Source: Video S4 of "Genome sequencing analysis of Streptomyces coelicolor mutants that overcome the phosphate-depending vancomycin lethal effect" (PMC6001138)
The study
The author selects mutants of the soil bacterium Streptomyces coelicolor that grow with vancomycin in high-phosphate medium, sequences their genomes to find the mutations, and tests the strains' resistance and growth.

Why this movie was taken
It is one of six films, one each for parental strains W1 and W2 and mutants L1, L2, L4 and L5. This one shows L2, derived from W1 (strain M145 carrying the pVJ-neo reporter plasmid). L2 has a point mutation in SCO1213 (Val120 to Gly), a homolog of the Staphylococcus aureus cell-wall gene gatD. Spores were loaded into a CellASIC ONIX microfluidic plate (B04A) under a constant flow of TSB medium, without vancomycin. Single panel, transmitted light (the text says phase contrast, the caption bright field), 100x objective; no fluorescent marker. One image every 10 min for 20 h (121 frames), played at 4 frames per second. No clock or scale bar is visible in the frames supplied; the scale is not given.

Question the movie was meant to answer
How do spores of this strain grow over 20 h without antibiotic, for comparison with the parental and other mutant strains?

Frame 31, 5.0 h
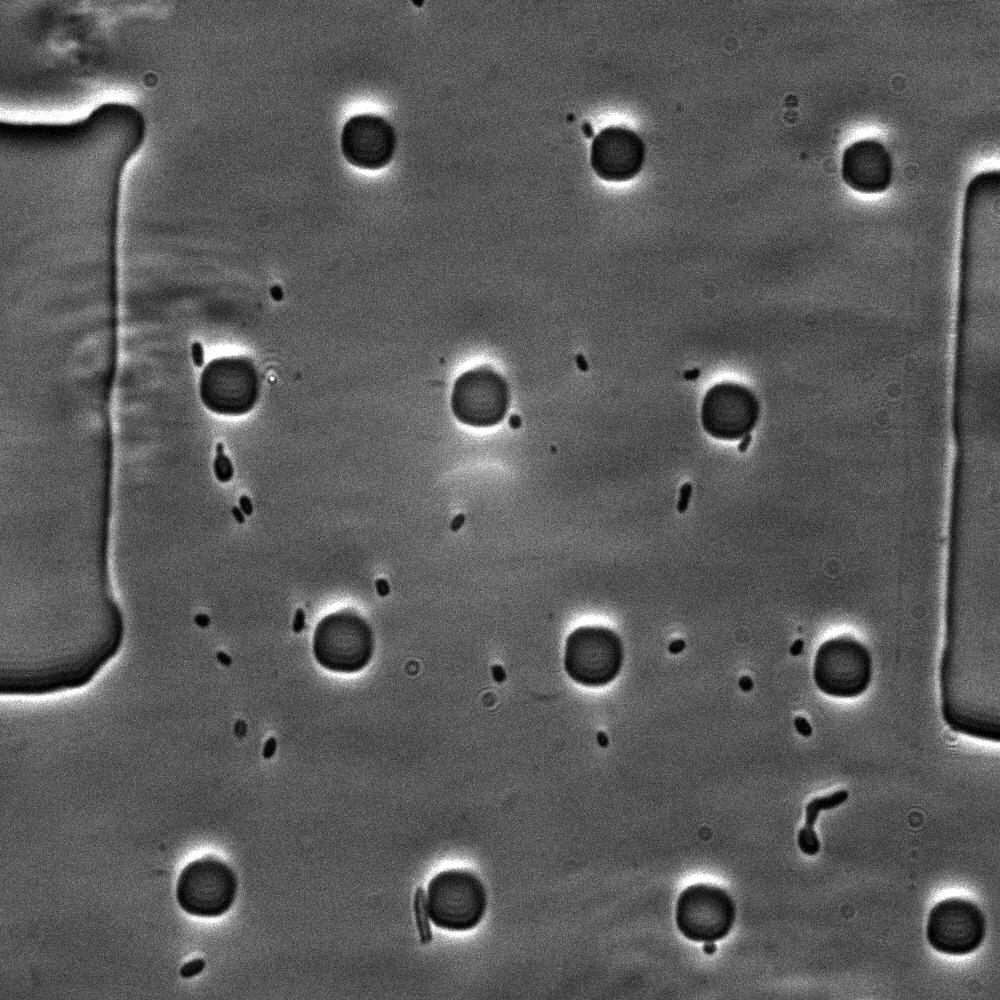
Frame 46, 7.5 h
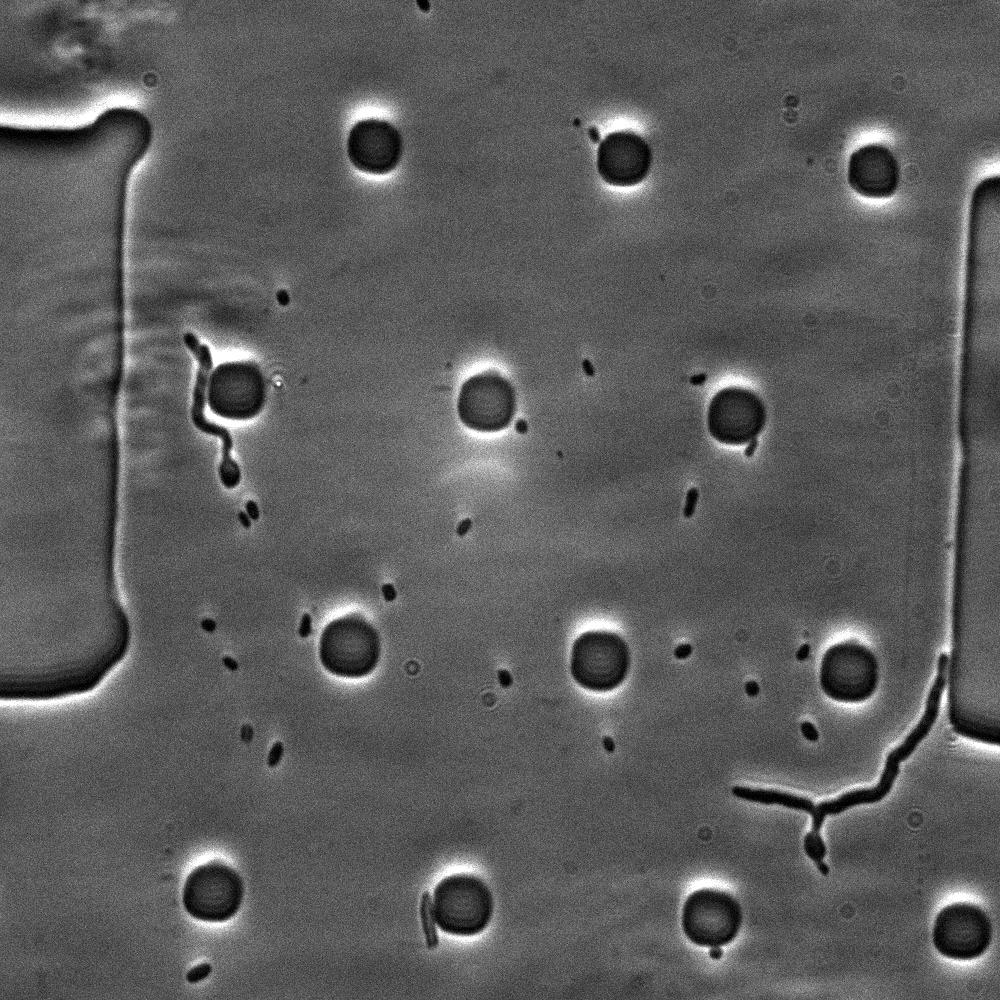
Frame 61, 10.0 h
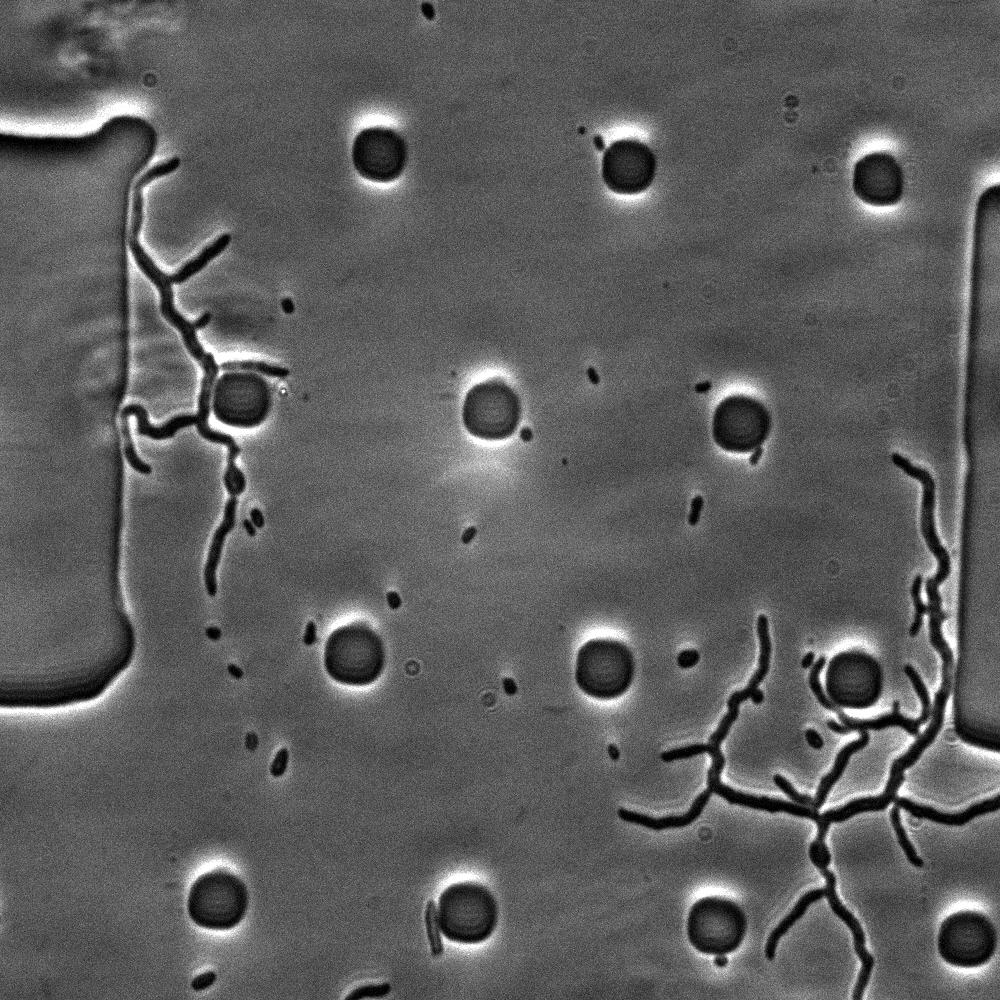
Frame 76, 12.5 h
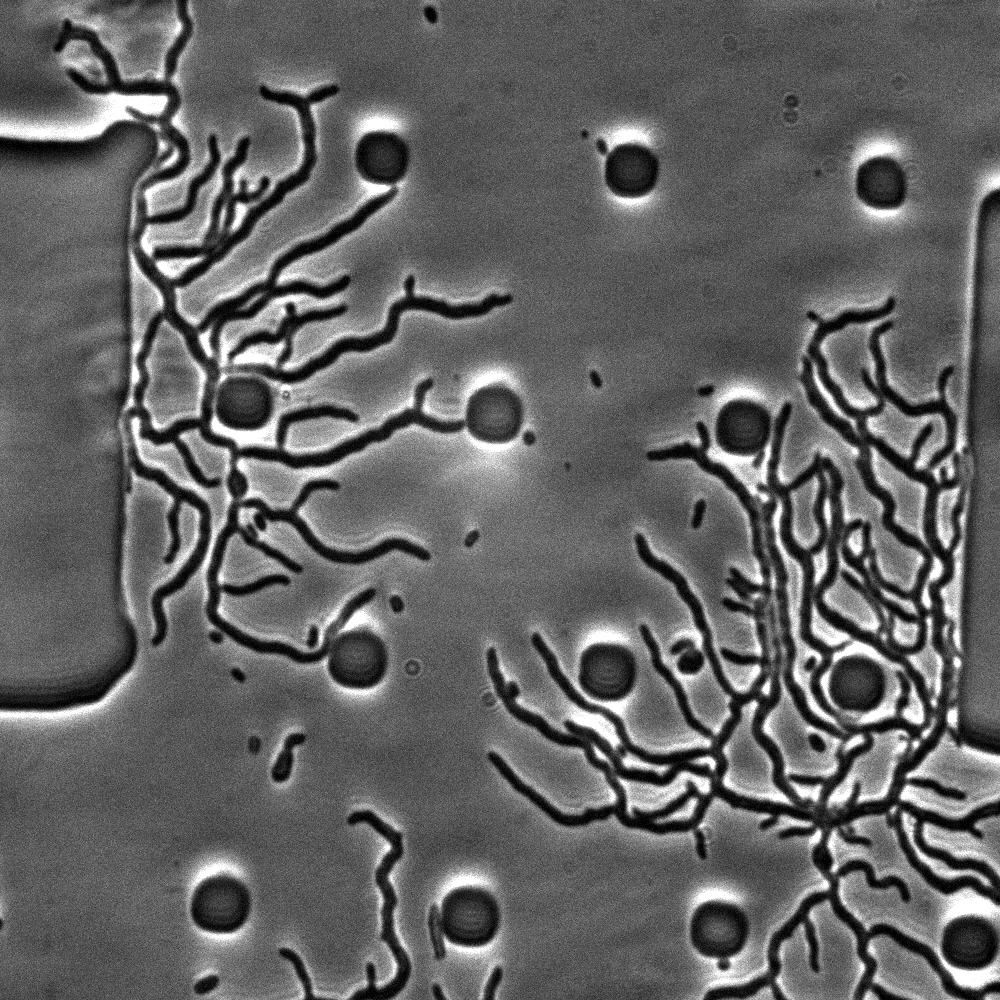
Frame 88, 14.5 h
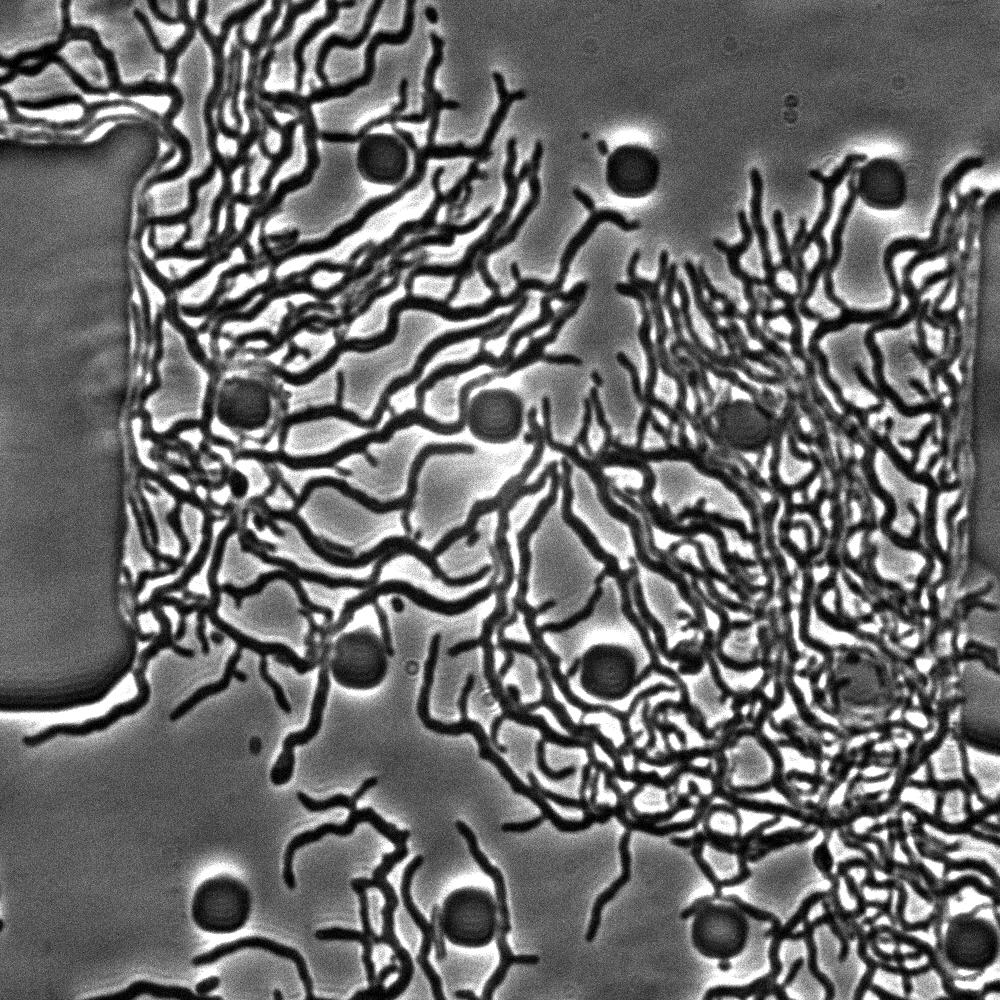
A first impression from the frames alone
Three spores germinate hours apart, then branch and open a second pole after similar delays. My notes put first tubes at about 3, 4.7 and 11.7 h. The first side outgrowth followed at about 6.3, 8.3 and 15.3 h, a lag of roughly 3.3 to 3.6 h. The opposite-pole tube followed at about 7.3, 8.8 and 15.0 h, a lag of roughly 3.3 to 4.3 h. The contact sheets agree in order: the second tube is present at 7.5 h on the right spore, at 9.0 h on the left spore, and after the long delay on the late one. The variability therefore seems to lie before the first tip. Later steps look like a conserved sequence set by elapsed time or by biomass per tip, even for the spore close to a crowded mycelium. Tip-limited precursor flux or delayed DivIVA assembly at the second pole could produce this, but that is inference, and n is 3.

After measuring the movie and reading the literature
Three spores branch after similar delays, others don't
In a film of one mutant of a soil bacterium, three spores that sprouted up to nine hours apart each made further outgrowths about 3 to 4 hours after the first, but only 2 of 13 spores scored in the other five films opened a second outlet on that schedule, so it is not a general rule.

Streptomyces spores swell, push out a germ tube, branch behind the tip and may open further outlets from the spore. The first reader saw three L2 spores do this hours apart but with matching delays.

What could not be tested comes first. There are only three scorable L2 spores and no replicate L2 film; scoring was by one unblinded eye; no marker shows DivIVA or precursor supply. The comparison with the other films was run and went against a general schedule, though those are other strains.

The timings largely hold. The right spore opens at 3.0 h, branches at about 6.4 h and opens its opposite pole at 7.3 h. The left does so at 4.8, 8.1 and about 8.7 h. The late spore tapers into a tube at 11.7-12 h and makes new tips at 15.0-15.3 h, but its hypha is hidden from frame 86, and the tips arise from a body flank before the neck. A fourth L2 spore germinates at about 12.2 h and may open again after about 1.7 h, ambiguously.

Elsewhere, 13 germlings were scored for a second outlet, and 2 of 13 are near the L2 range. W2 gave 1.5 h, at least 2.5 h and about 8 h. L1 gave one case under 1 h. Two W1 spores showed none for over 8.5 h. L4 gave about 2.5 h, before its branch. L5 gave one with none for 8.5 h and three of about 1-3 h. The two that fit, and so speak against my reading, are a touching L1 pair (about 3.2 and up to 4.5 h). First-branch lags in L4 (3.5 h) and L5 (under 3.7 h) also match L2, and one L1 germling is near (about 4 h), but W1 needs nearly 6 h, another L1 spore about 5 h and a W2 spore about 7.5 h.

Length gives no better rule: 148 and 225 px at first branch in L2, 258 and 234 px in W1, 166 px in L4. Total length at second opening was similar in two L2 spores; two cases decide nothing.

The likeliest reading is ordinary asynchronous germination with variable later outgrowth, and a small-sample match in L2. An L2-only schedule is weakly possible. Cause is untested.

The paper says only that elongation and growth seem diminished in L2 and L4. The nearest opened work concerns branch initiation at a critical DivIVA focus size and branch distances, not these lags.

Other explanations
1. Conserved post-emergence clock in L2 only. For: SB lag 3.2-3.6 h and SP lag 3.0-4.3 h in 3 of 3 scored spores, with FT spread over about 9 h. Against: the third is partly hidden and in reversed order; a fourth may have a lag of about 1.7 h; no replicate. About 10%.
2. Length or biomass-per-tip threshold. For: total length about 304 and roughly 325 px at SP in 2 L2 spores. Against: 148 vs 225 px at SB in the same two, where time matches better; at SB 258 and 234 px in 2 W1 spores and 166 px in 1 L4 spore. n = 5 in three strains. About 10% together with rival 3 as a full account.
3. Apical dominance, one tip suppressing others. For: one pole's tube stalls while the other extends in 1 W2 and 1 L1 spore. It would explain variability rather than constancy, so it can also act within the best explanation. Inference only.
4. DivIVA assembly or precursor flux as the cause: untested, no marker.
5. Imaging artefact: rejected, since outgrowths persist and lengthen over many frames and drift is small.

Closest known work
PMC3297577 (opened in passages) is the nearest opened: a branch starts when a DivIVA focus reaches critical size, foci arise by splitting from tip foci, and the first germ tube follows a growing focus on the spore envelope. Same: branching delay set by something that grows after a tip exists. Differs: it measures tip-to-branch and branch-to-branch distances in vegetative hyphae, not lags from first tube to branch or second outlet. Left as new: only these lag values in the films, for a few spores.
PMC5157956 (keyword read): one introduction passage, nothing on second-tube timing.
PMC5693915, PMC10989842, PMC3575473, PMC13121528: search abstracts only, not opened, so whether they report such lags is unknown.

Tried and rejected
First drift run gave no output, replaced by a check. The L5 length trace wandered off the hypha and was discarded. Late L2 spore length at branching not measurable, its tip being hidden from about frame 86. W2 and L1 lengths not traced because hyphae leave the field or run under others. Second outgrowth of the fourth L2 spore left unscored. Later W1 and W2 germlings with tubes at about frames 25-59 were seen but not followed to both events, so they are outside the 13. Three literature searches only; no blinded rescoring.

